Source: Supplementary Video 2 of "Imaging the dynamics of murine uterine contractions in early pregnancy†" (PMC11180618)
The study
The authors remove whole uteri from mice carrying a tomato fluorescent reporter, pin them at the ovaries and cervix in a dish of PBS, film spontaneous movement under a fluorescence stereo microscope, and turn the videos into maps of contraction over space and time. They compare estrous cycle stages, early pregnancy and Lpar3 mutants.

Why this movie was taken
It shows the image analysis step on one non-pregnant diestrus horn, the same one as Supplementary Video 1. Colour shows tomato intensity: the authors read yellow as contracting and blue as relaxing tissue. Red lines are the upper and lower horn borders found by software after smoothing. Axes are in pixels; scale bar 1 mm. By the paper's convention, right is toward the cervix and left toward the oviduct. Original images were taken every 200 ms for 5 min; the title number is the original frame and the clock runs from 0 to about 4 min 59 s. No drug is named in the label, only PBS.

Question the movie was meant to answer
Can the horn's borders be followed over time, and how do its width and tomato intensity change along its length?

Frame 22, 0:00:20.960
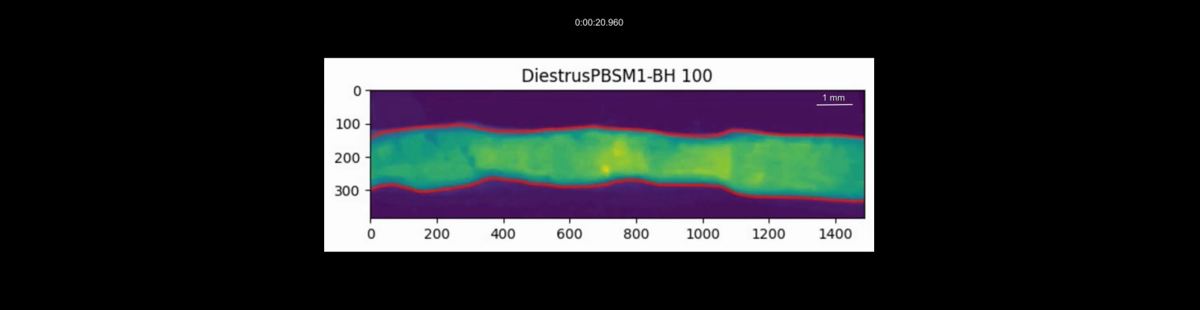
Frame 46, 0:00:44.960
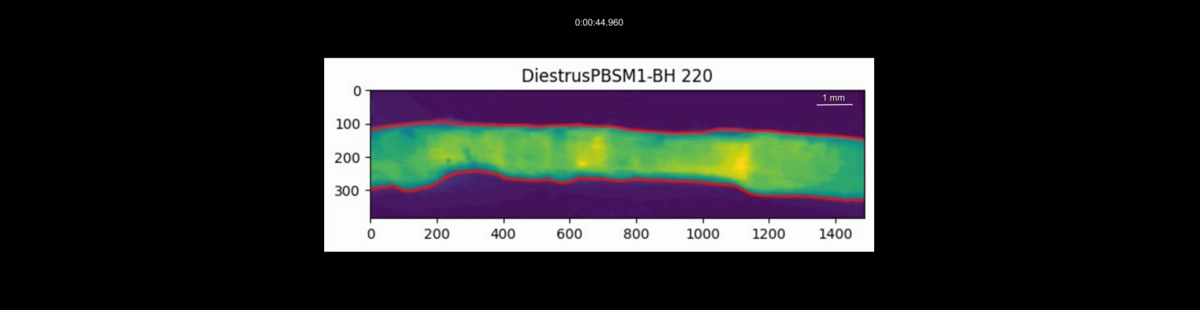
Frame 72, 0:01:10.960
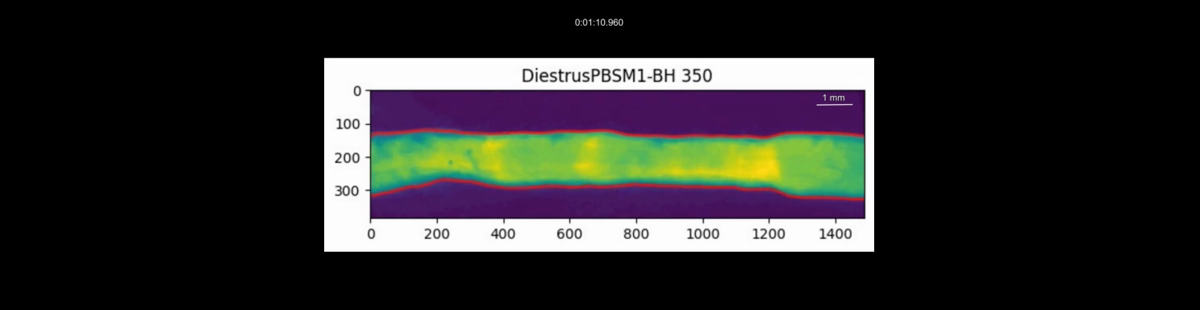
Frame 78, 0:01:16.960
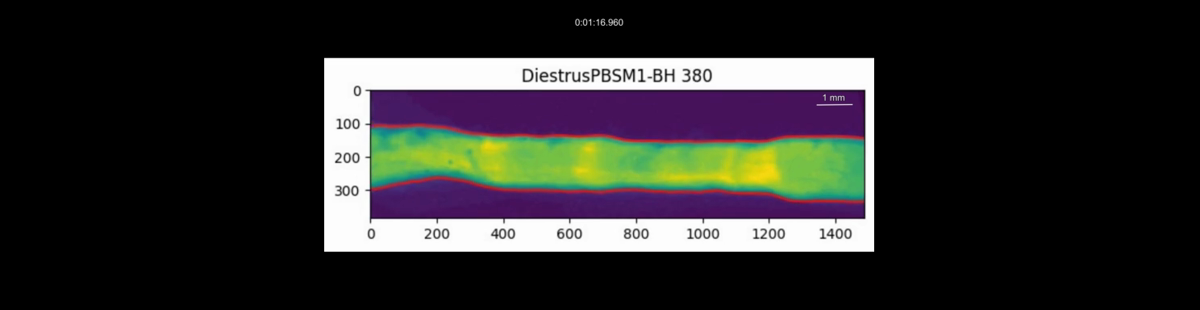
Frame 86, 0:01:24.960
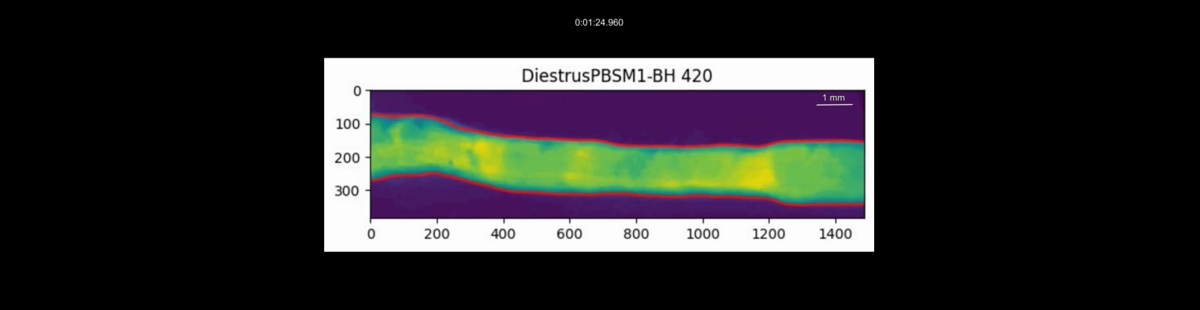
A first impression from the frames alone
Large wall sliding imitates wave propagation in fixed coordinates. Seen: the mid-horn spot and notches slide more than 1 mm toward the oviduct by about frame 103. The oviductal focus later travels more than 1 mm toward the cervix (about frames 112-228), then back after frame 264. These speeds overlap those of real recruitment fronts. Inference: a space-time map in fixed image coordinates would draw diagonal bands for carried tissue and true propagation alike, so speed, direction and event counts could be wrong unless wall motion is subtracted.

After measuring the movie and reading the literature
Wall sliding mimics some uterine contraction waves
In one mouse uterus movie, two of the six main bright bands that seem to travel along the horn are mostly pieces of wall being dragged, while the other four still travel, at changed speeds, once the dragging is subtracted.

A horn held at its ends can slide in the middle: where muscle shortens, neighbouring wall is pulled toward it. In the supplied movie the mid-horn spot shifts about 1.7 mm toward the oviduct by frame 103, and the oviductal focus shifts about 1.06 mm toward the cervix and then most of the way back. Dark notches in the upper wall of the raw recording, Video 1, move with them: -1.24 and -1.32 mm mid-horn by 102 s, 0.7-0.85 mm near the oviduct, 0.3 mm at the cervical end. The observation stands, though slides above 1 mm in this phase belong to the middle of the horn.

The reader's test was to rebuild the map in wall-fixed coordinates. Of six main bands, two collapse: the mid-horn spot (-16.2 to -2.9 um/s) and the oviductal focus at 160-220 s (+17.1 to -1.0). Four survive as moving fronts, with speeds changed by about 15-45%. The cervix-ward front speeds up because it moves against the tissue. So fixed coordinates do mix carried tissue with propagation, and change the speed even of real fronts.

The limit of the claim is equally measured. If the whole wall slid with its upper notches, stripes in the lower rows should match. In direction they do, 117 of 126. In distance they do not: 33 of 126 within 0.2 mm, slope 0.39, against 139 of 139 and 0.98 in a synthetic carried movie. Unwarping barely straightens the lower rows (0.040 to 0.056). Bending or rotation of the horn, or compression freezing faint texture, could explain this; these files cannot decide. Sliding is therefore seen, and sufficient for two bands, but its share of the column-mean map is not established.

This matters because the paper scores a wave by how far a traced line wanders along the horn and by its slope. Wall notches alone, put through that recipe, return 0.06-0.67 mm and about 2-23 um/s (turning points needed at least 0.08 mm prominence), a range that includes the diestrus medians of 0.189 mm and 12.8 um/s. That is overlap, not proof that the authors traced notches. Video 3 supports sliding in one estrus horn (r=0.93); Video 4 is inconclusive.

The principle is known as shunting, with its correction published and its signature simulated. The source paper plots the pattern (Fig 2E) and reads it as contraction waves, with no correction described in Methods. Which muscle pulls was not tested, and nothing here shows the stage or genotype differences to be wrong. The evidence is one diestrus horn, eight landmarks (three weak), and one clear independent repeat of two.

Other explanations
(a) All diagonals are true recruitment (under 5%): 2 of 6 bands become nearly stationary, and dark notches draw the same undulations.

(b) All diagonals are sliding (under 5%): 4 of 6 bands survive, and one runs against the tissue.

(c) Rigid dish or stage drift as main cause (under 5%): motion is non-uniform, -1.3 mm mid-horn against -0.3 mm at the cervical end in the same interval. A mechanical lift at about 262-275 s is not excluded.

(d) Upper edge moves but the lower wall much less, through bending or rotation (about 40%, compatible with the main explanation): fits slope 0.39 in a check and the visible bending of the oviductal end. It would shrink the error in column-mean maps.

(e) Compression hides lower-wall motion (about 40%, also compatible): texture jumps at 60 s refreshes; most test windows lie between refreshes.

(f) Circular tracking of bright bands (about 10%): reduced by dark notches and leave-one-out, but only 8 landmarks, 3 of them weak.

(g) Sliding is a legitimate sign of longitudinal contraction: partly true; it shows that muscle pulls somewhere, not where (inference).

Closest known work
Nearest: PMC5900429 (opened at passages). Calls this 'shunting' and gives the same remedy, using integrated strain maps so each map column is a fixed wall point. Differs: diameter maps, mostly gut.

PMC2254420 (opened at passages). Simulates a contraction fixed to a swinging wall: its map line oscillates by the swing. Differs: simulated gut, diameter.

PMC6882407 (search abstract only): rabbit gravid uterus mapped by strain rate.
PMC6224482 (search abstract only): motion compensation in fluorescence movies of beating hearts.
PMC11180618: source paper.

Left as new: showing the known problem in one tomato-intensity map of a mouse uterine horn, with 2 of 6 bands collapsing and 4 surviving. No such re-analysis found in 4 searches.

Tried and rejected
First flow tracker: search range too short for the fast phase after 262 s, replaced. Local front followers stuck to texture, replaced by minimum-cost paths whose endpoints I chose by eye. First per-stripe test (98 of 149 right sign, 30 of 149 within 0.2 mm) used a follower that penalised movement; rerun with synthetic carried and still controls, which still came out quantitatively against full carriage. Flow unwarping bunches paths near fronts. Video 4 did not beat its null. My earlier wording that stripes are 'largely' dragged wall is withdrawn.

